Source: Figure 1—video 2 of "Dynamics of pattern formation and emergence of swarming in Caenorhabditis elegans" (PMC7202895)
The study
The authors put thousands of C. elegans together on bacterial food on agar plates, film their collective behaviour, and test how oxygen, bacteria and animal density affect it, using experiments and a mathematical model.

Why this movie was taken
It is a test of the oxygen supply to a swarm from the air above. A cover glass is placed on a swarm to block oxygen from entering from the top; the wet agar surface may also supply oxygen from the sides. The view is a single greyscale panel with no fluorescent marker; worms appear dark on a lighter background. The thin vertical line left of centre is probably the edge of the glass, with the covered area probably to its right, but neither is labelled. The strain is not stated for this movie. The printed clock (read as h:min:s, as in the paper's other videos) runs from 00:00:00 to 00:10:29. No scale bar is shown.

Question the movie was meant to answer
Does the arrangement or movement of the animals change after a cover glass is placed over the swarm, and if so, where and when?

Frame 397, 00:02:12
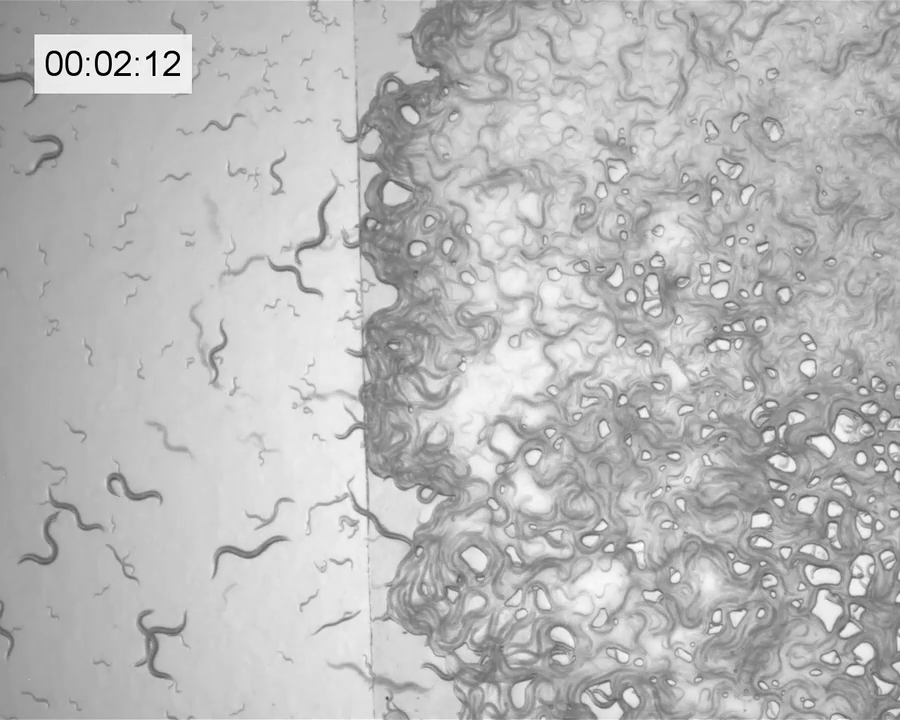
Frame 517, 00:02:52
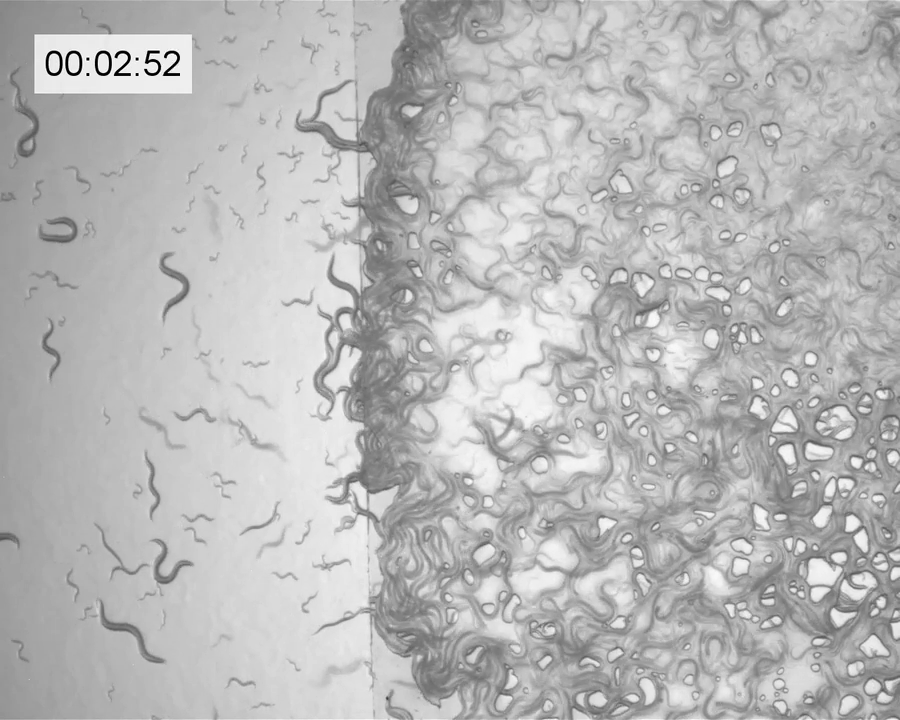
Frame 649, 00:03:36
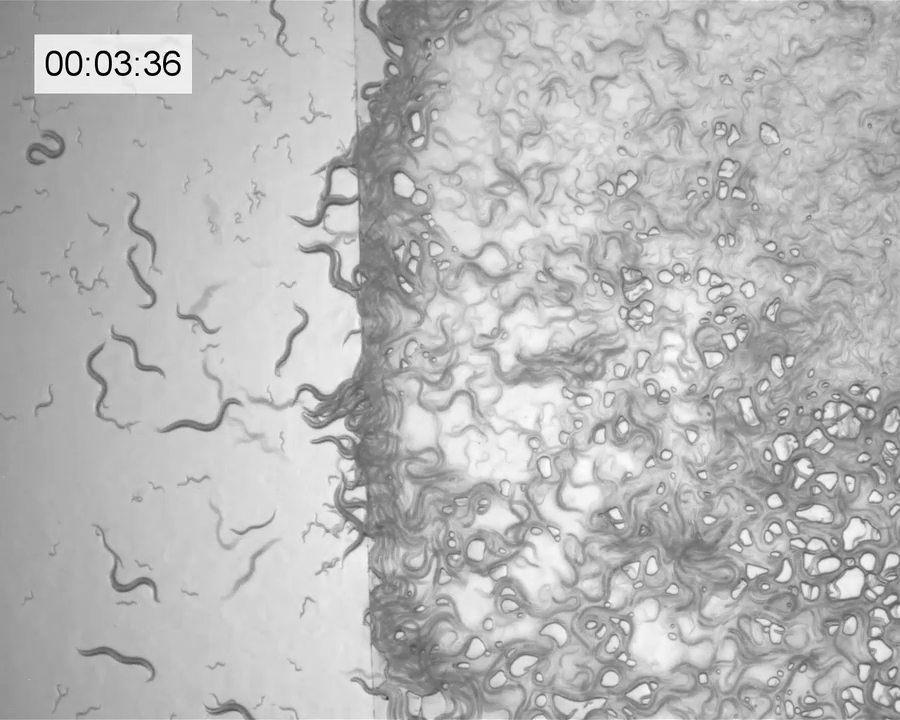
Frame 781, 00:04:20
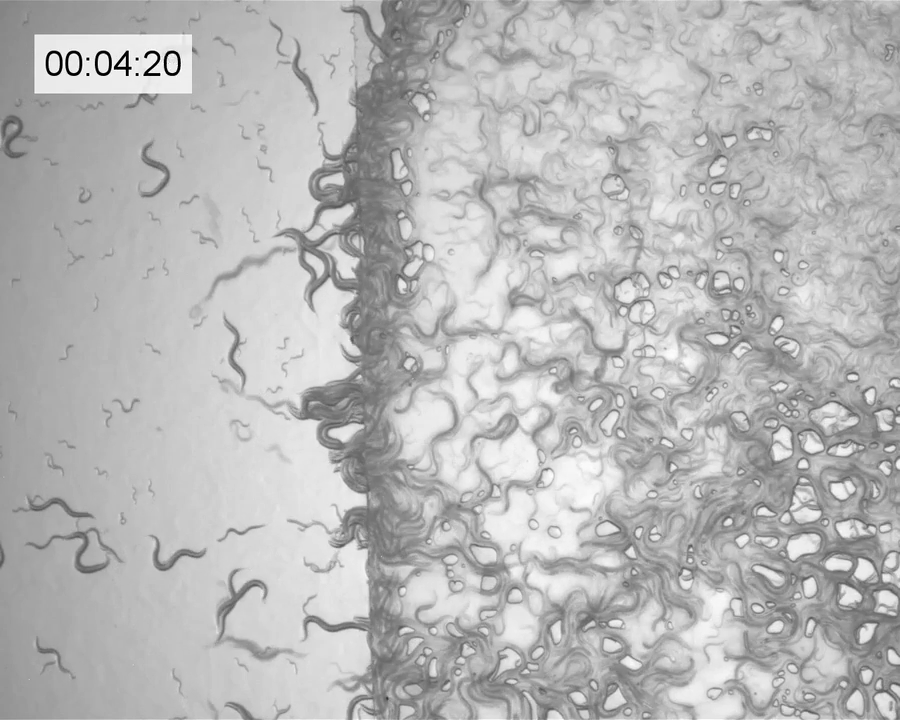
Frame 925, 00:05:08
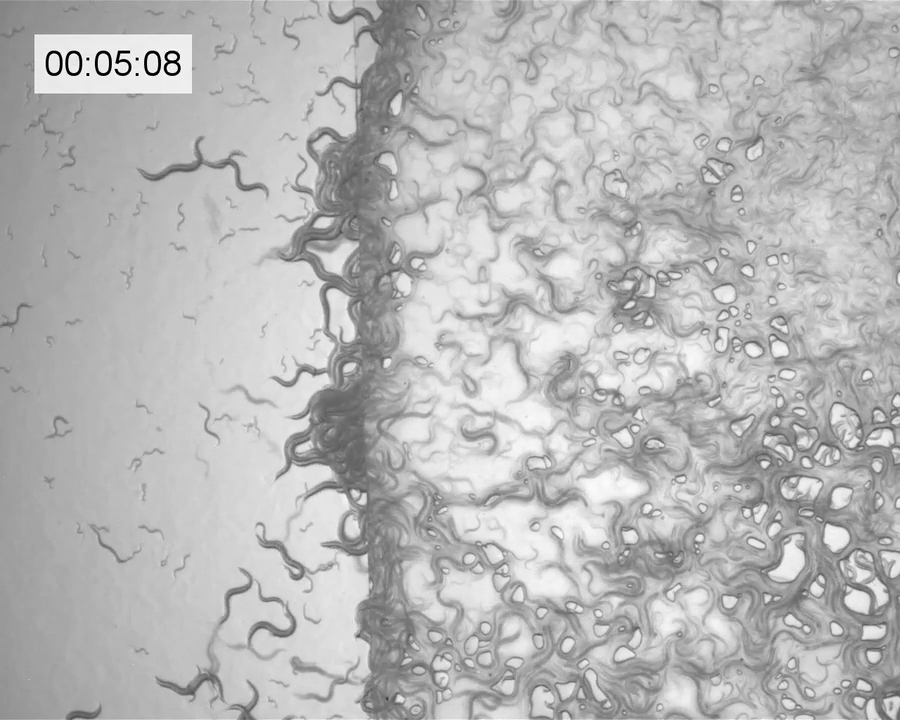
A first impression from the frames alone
Possible sorting by life stage: thin, small worms remain in the clearing while adults mass at the edge. As the mat empties, many worms left in the clearing look thin and pale, whereas the rim and outer tufts are mostly thick adult bodies. Adults may migrate more strongly, meet oxygen limitation sooner, or have more force to move through the film. The covered mat's threefold drop in movement could then partly reflect a change in which animals remain rather than slowing of each animal. Alternatively, larvae were always there and were hidden under adults.

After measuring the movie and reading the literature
Small worms remain, but no sorting is shown
Thin young worms do stand out behind the crowded rim, but they were visible from the start and adults remain there too; unexpectedly, on this one plate most small worms in open air also came nearly to a stop within ten minutes, while most loose adults beside them kept crawling.

Missing first: larvae under the early mat cannot be counted, speeds by size under the glass could not be tracked, and there is no second plate. What follows is one movie.

When the swarm is covered, worms gather at the glass edge and the mat behind thins. The first reader saw thin animals left there and adults at the rim, and proposed sorting by life stage, which might explain the fall in movement.

The appearance is real in part. The late clearing holds many thin worms and the tufts are mostly adults, but adults remain in the clearing as well. By width, the thick share of the clearing rose from 0.23 to 0.34 while thin samples stayed flat at 290, 294 and 267; the tufts ended at 0.36. Larval enrichment is thus not measurable. Against this, the last frame alone has 0.41 in the tufts and 0.28 in the upper clearing, and early overlap hides larvae, so modest sorting stays possible. Thin worms were in view from the first minute, and the swarming protocol states no staging step. Unmasking is the simplest account.

A change in which animals remain is not needed to explain slowing: chance-corrected body persistence rose within thin worms (0.10 to 0.73) and thick worms (0.53 to 0.85) under the glass.

The uncovered side gave the unexpected result. Small worms there went from 1888 of 2416 linked observations moving to 164 of 808, and middle-sized ones from 808 of 958 to 129 of 451. Loose adults stayed mostly mobile, 305 of 359 and then 121 of 153, with a dip to 154 of 210 between. Late frames show still small worms beside travelling adults. Two results limit this. Thick bodies in the open, taken together, also grew more persistent, 0.33 to 0.71, and removing ghost images did not abolish it; adults caught in tangles contribute. And small worms halved in number, so not every mover is accounted for.

Seen, then: thin worms slow on both sides of the glass edge on a similar course. Untested: why. Fading arousal, film drying, light and dwelling on food all fit, and the paper's Fig. 2b shows N2 slow on food in air. The paper prints the mixed-size picture in Fig. 2 supplement 2b without comment. Decisive would be staged and labelled animals, covered and uncovered, filmed before and after placing the glass.

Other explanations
For the clearing: (1) adults leave in excess, real sorting (about 25%). For: tufts gained thick samples (74 to 99) and lost thin ones (218 to 100); frame 1889 contrast 0.41 against 0.28. Against: thick share in the clearing rose instead of falling; part of the thin loss is covering by the clump. (2) Optical thinning by glass or depth (about 5%). For: bodies under glass have lower contrast. Against: adult widths of 6-9 px are still read there, and many thin bodies are also short.
For the slowing, judged separately: (3) composition alone explains it (under 10%); against, both classes slow. (4) Oxygen block alone slows the covered thin worms (about 20%); against, thin worms in open air rise from 0.20 to 0.65 where covered ones rise from 0.10 to 0.73, and tracked open small worms fall from 1888 of 2416 moving to 164 of 808. (5) A cause shared by the plate, such as fading arousal after handling, film drying or draining, light, or dwelling on food (about 65%): fits timing, none tested. Two different causes on the two sides remain possible. Paper's Fig. 2b has N2 on food slow at 7-21% oxygen, so ordinary dwelling on food is a plain candidate.

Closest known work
Nearest opened: PMC7202895 (source): same experiment and accumulation at the edge; Fig. 2b already gives slow motion on food. Not there: size classes, or speed on the uncovered side. PMC5579267 (opened, passages): larvae on food raise adults' probability of leaving, by pheromone; hours, no oxygen block. Abstract only: PMC8354456 (starved L1 aggregation), PMC10752585 (roaming and dwelling over minutes), PMC13347130 (speed raised for minutes by a stimulus). What is left as new is small: on one plate, small and middle-sized worms in open air slow on the same time course as thin worms under the glass. Searches found no size sorting under a cover glass.

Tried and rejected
Component tracking of covered worms: too few objects; replaced by persistence with a random-offset chance level. Two runs returned no output and were rerun in lighter form. Raw persistence under glass is misleading (chance 0.6-0.7 early). Static ghost images as the cause of the rise in open-side thick persistence: tested and rejected, dark bodies alone rise 0.29 to 0.70. Departure of movers as the sole cause of slowing: not favoured, as still small worms per frame rose 5.9 to 16.0 before falling to 10.9, but some departure or absorption into tangles is likely since totals halved. Lost links biasing against movers: small-worm linking rose from 2416 of 2990 to 808 of 926, so unlinked fast worms would strengthen the early moving share.

